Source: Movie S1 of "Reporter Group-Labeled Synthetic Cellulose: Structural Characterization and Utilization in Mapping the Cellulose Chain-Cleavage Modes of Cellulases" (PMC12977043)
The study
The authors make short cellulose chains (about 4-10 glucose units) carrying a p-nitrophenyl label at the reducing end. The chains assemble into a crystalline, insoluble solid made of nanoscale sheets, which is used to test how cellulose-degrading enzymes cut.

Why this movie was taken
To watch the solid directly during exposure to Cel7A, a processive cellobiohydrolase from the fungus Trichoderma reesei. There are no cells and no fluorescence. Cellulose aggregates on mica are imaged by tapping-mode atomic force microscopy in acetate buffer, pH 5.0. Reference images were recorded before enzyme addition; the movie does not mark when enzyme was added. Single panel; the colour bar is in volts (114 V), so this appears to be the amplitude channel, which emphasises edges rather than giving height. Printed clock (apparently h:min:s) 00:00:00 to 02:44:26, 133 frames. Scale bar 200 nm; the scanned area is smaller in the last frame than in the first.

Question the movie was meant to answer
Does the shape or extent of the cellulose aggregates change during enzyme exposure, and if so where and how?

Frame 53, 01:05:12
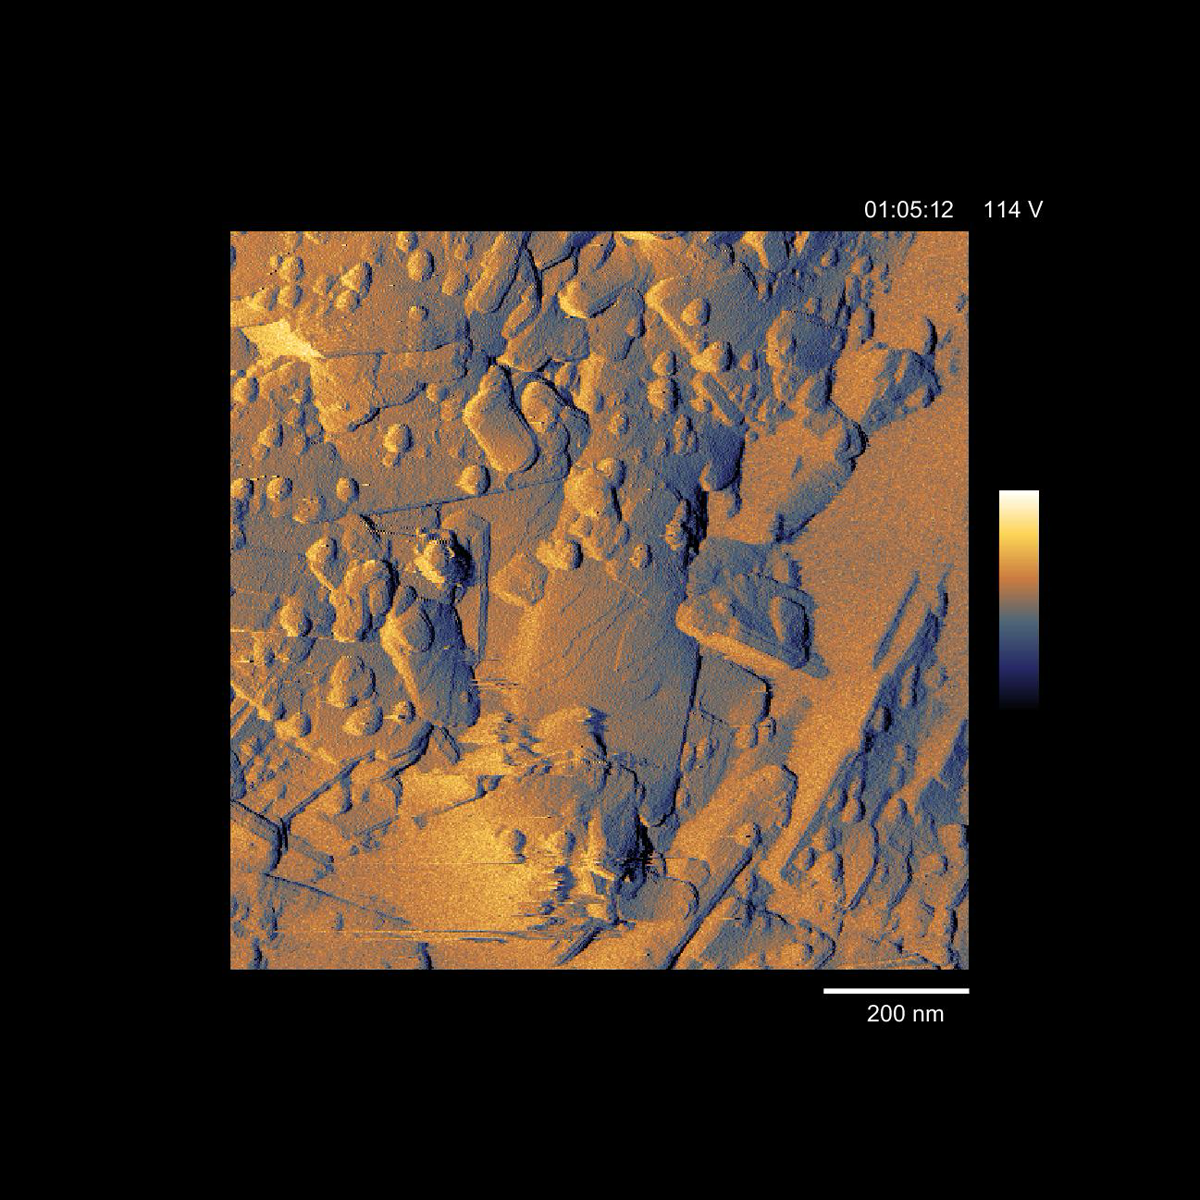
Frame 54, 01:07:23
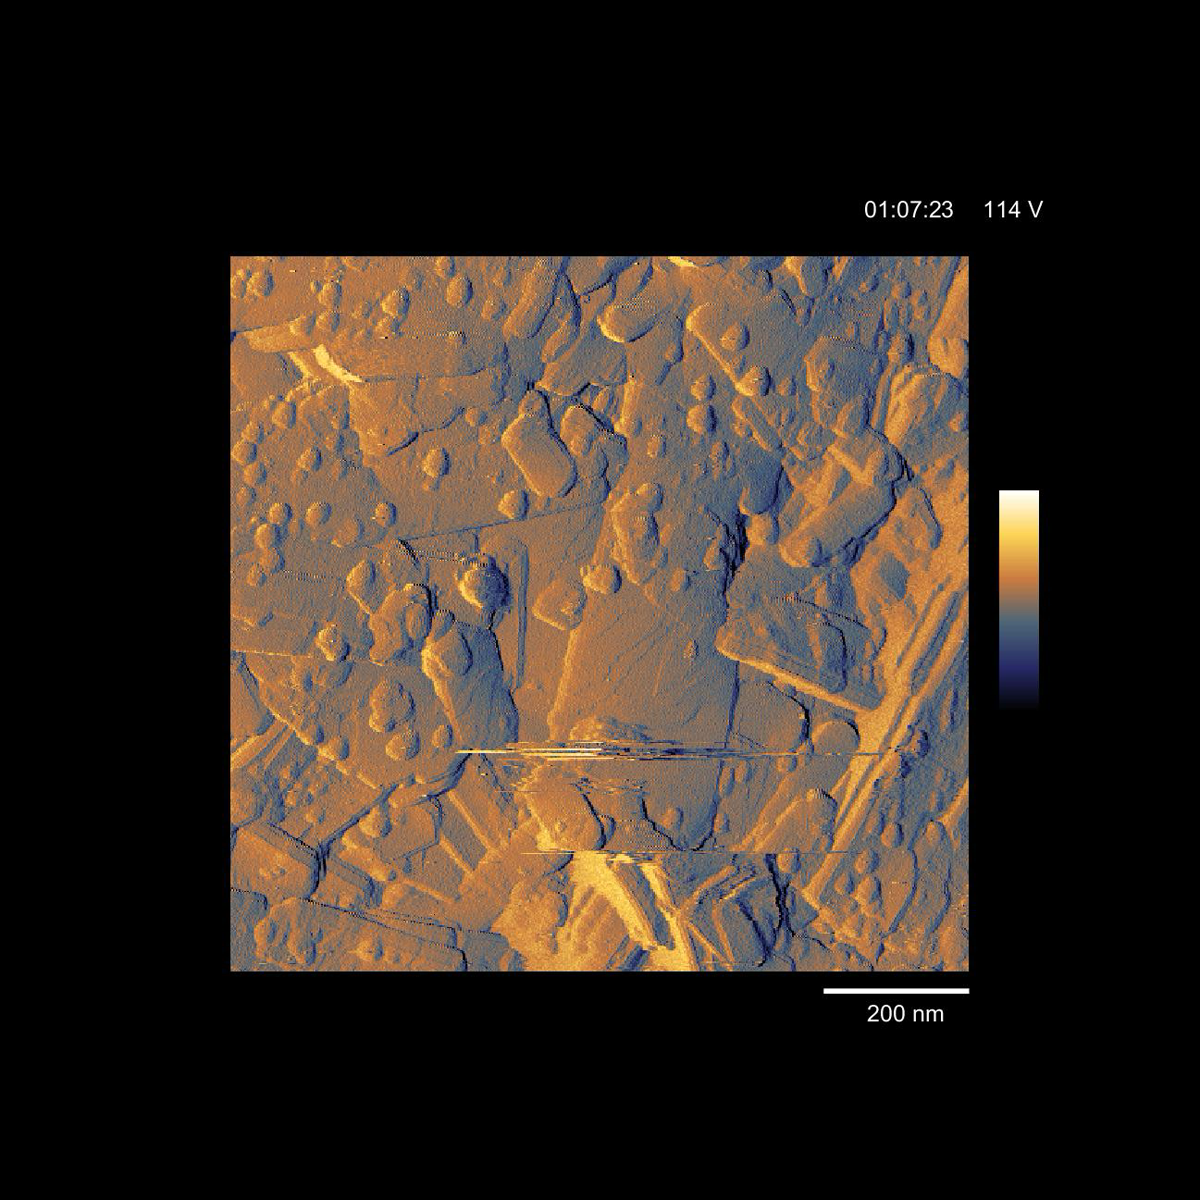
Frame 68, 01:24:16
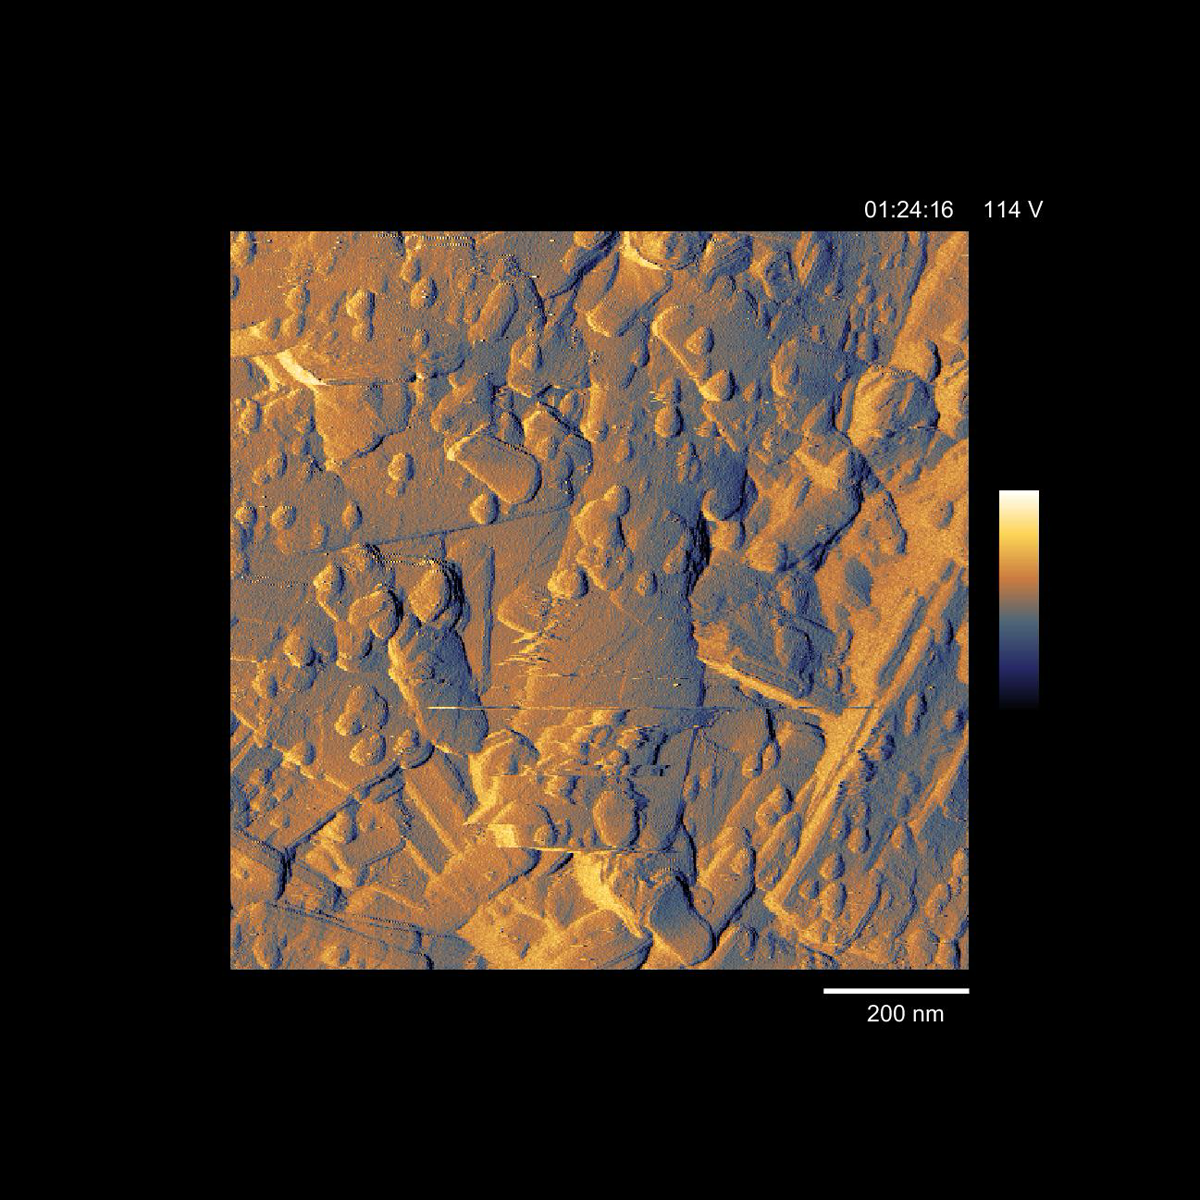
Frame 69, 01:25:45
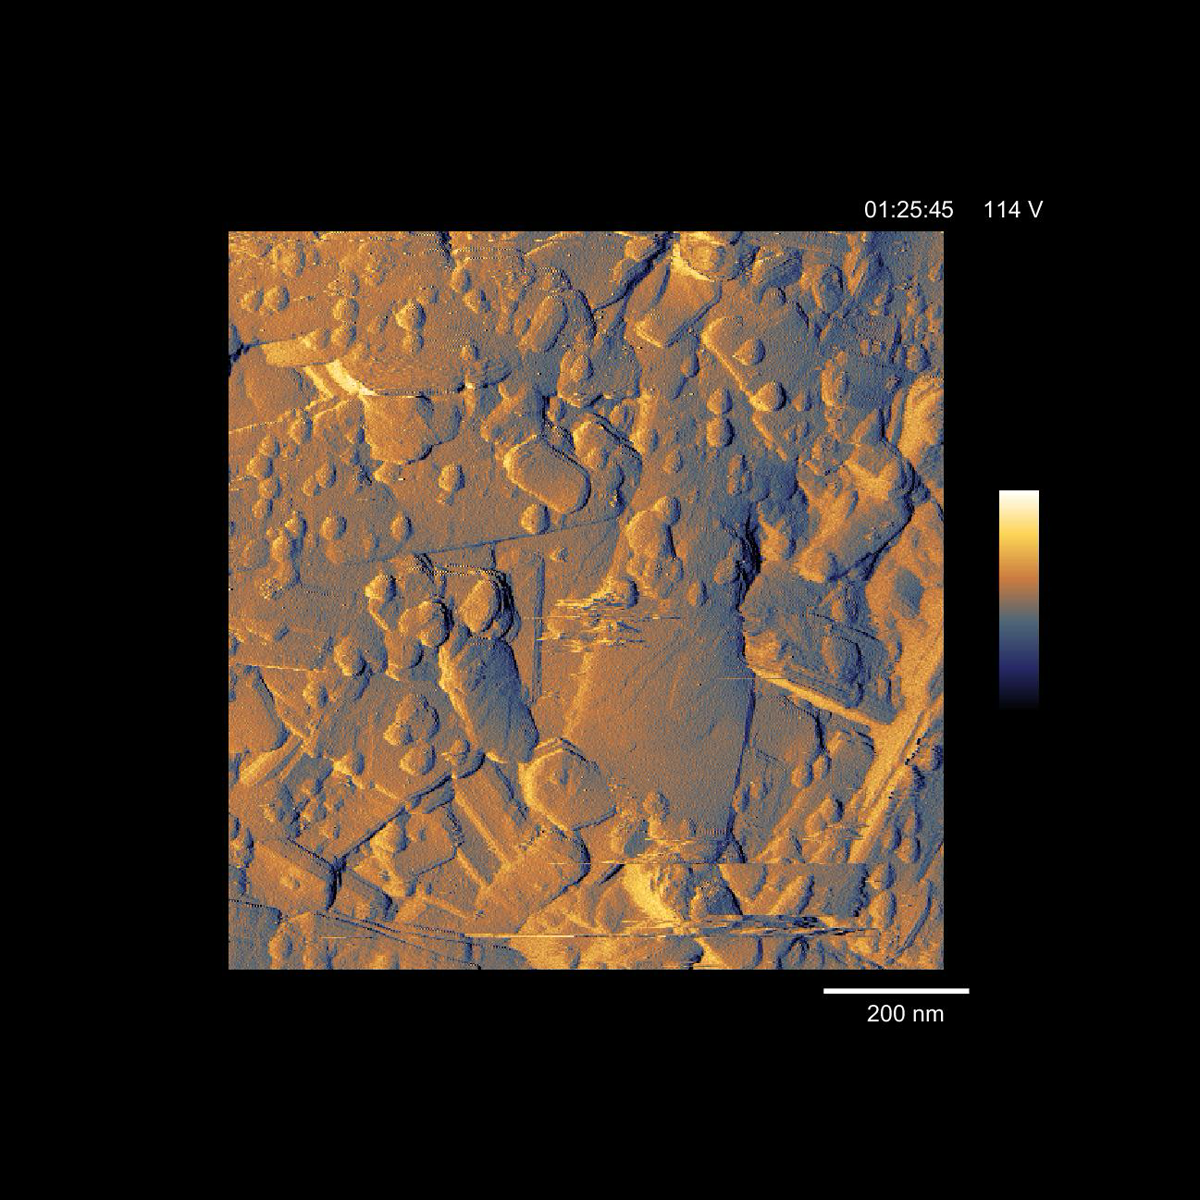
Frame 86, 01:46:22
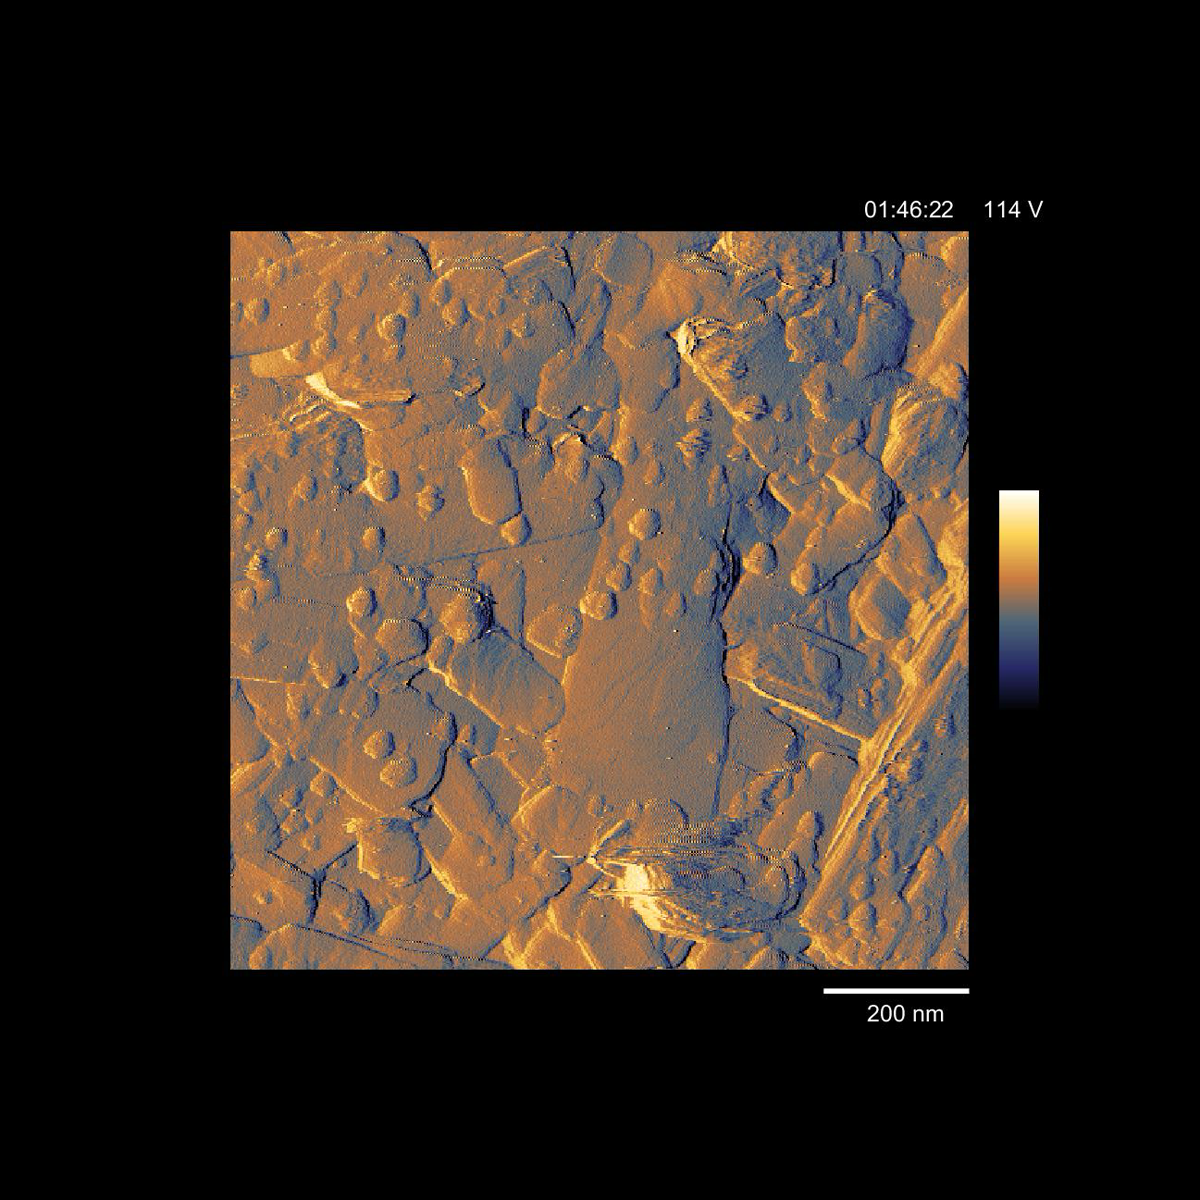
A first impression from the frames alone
Thin sheets wait, then retreat quickly once a rim is breached. The lobed sheet keeps its outline from about 1:34 to 1:41, then goes from about 110 to 45 nm in about 5 min. The narrow sheet stands for well over an hour before one notch opens at 1:52 and cuts across about 45 nm in about 5 min. A long wait followed by fast local loss suggests that starting a defect, rather than extending it, is the slow step. In other cellulose work, Cel7A is often limited by finding or threading a free chain end. A crack started by the tip could show the same pattern.

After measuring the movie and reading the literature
One sheet erodes soon after neighbours leave
Several thin cellulose sheets stood for minutes to an hour and then lost ground within minutes, but in the one sheet traced closely the edge had been partly masked by neighbours until just before it gave way, so the wait cannot be read simply as the enzyme being slow to start.

What is missing comes first: there is no time-lapse without active enzyme, no raw height during the wait, and no independent second movie. The cause cannot be settled here.

The first reader saw thin cellulose sheets stand unchanged and then vanish quickly, and read the wait as slow initiation by Cel7A. The losses are real. All four sheets I looked at stood and then lost ground faster, but they were picked because they were lost, and the waits range from about 7 minutes to about 50 scans.

The best-traced is a narrow sheet between ribbons at lower left. Its rim stays put within a few nanometres from 1:07, when it first becomes visible, until 1:51, about 44 minutes; earlier it is hidden, so 'well over an hour' is not shown. At 1:52 the lower end opens; one scan later some 37 nm of rim has stepped in by 15-16 nm, the front nearly stalls for three scans, and the rest is gone by 1:58.

Its surroundings changed first. A covering sheet is jerked aside at 1:41:36. The edge of a shelf lying against the rim vanishes between frames 83 and 84. At frame 86 the rim signal is up 1.85-fold, against 0.89-1.20 in three control rims; two other controls were crossed by moving objects and discarded. The rim opens five scans later. This suggests a rim laid bare and then eroded within minutes.

Several facts weaken that. The signal rose two scans after the shelf edge went. Image contrast had dropped at frame 74, and against earlier frames the rise is nearer 1.5-fold. The rim above the shelf was exposed all along and did not retreat. Neighbour loss just before breach was traced in one of four sheets, and I did not measure how often neighbours move anyway. An elongated plate that I first called a counterexample in fact stands for about 13 minutes and then shortens over about 6.

The authors chose the narrow sheet for Fig. 5C-D and Movie S2, as directed edge degradation. Movie S2 is cut from S1 and its clip begins after the neighbours had gone, so wait and unmasking are not shown. Fig. 5D's steady plateau favours lateral erosion over thinning during the loss.

The tip is a serious rival, since the authors state it moves sheets. Layer-by-layer exposure (PMC13010264) and slow exit of single Cel7A molecules from a static state (PMC8390518) are known. What remains new is small: one sheet whose masked rim gave way soon after it was exposed.

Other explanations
1) Tip force or mechanical fracture (about 25%, possibly with enzyme). For: neighbours jump mid-scan; the authors say the tip displaces sheets; front moves about 16 nm in one scan and about 20 nm in another; no control movie. Against: front moves only inward, no fragment seen, a curved remnant survives many scans.
2) Initiation-limited attack, as the first reader proposed (about 20%, raised from my first report). For: standing then faster loss in 4 of 4 sheets, one standing about 50 scans; Cel7A is mostly static when bound (PMC8390518). Against: in the narrow sheet the edge geometry changes late in the wait; retreat itself stalls for about 3 scans; after exposure wait (about 6 min) and retreat (about 5 min) are comparable; waits in sheets 2 and 3 are only about 7-13 min. The four were selected for being lost, so they cannot give a true waiting-time distribution.
3) Thinning during the wait (about 7%): raw height not available; the elongated plate dims along its length at frames 73-75, which coincides with the contrast drop and cannot be separated from thinning.
4) Registration or display artefact (about 3% for the loss itself): the adjacent ribbon is static and the loss also appears in the height images of Fig. 5C.

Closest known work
Nearest: PMC12977043 (source, opened): same events as directed edge degradation. Left as new: at least 44 min of standing before the Fig. 5C event, and the loss of neighbours with a taller rim just before it, in one sheet.
PMC13010264 (opened, passages): time-lapse AFM of cellulases on bacterial cellulose; layer-by-layer ablation, lateral peeling, gradual exposure of a resistant core. Same: attack moves on to what is exposed. Differs: fibrils, and exposure there slows the reaction.
PMC8390518 (opened, passages): single TrCel7A mostly static, runs about 39 nm at 3.2 nm/s, limited by exit from the static state. Same: slow starts per molecule. Differs: no sheet edge or waiting time of a whole sheet.
PMC4828794 and PMC5815216 (search openings only; not opened): real-time AFM of CBH I peeling, and of LPMO raising cellulase accessibility.

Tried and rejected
Searched the right-hand bar area and the top-centre sheet first; the top-centre sheet changes outline by being rotated mid-scan, so it is not the lobed sheet. The sheet over the narrow sheet's upper rim is displaced and rotated, not shrunk to 45 nm. Movie S2 was considered as a repeat and rejected as cropped from S1. A global contrast change was tested as cause of the brighter rim: three usable controls 0.89-1.20 against 1.85, two excluded (3.70, 0.30); it may explain part of the rise. Withdrawn from my first report: the elongated plate as a clean counterexample. Not run: base rate of neighbour disturbances, and tracing of clip 2's plate; calls are used up. Timestamp cropping failed; clocks were read from frames.

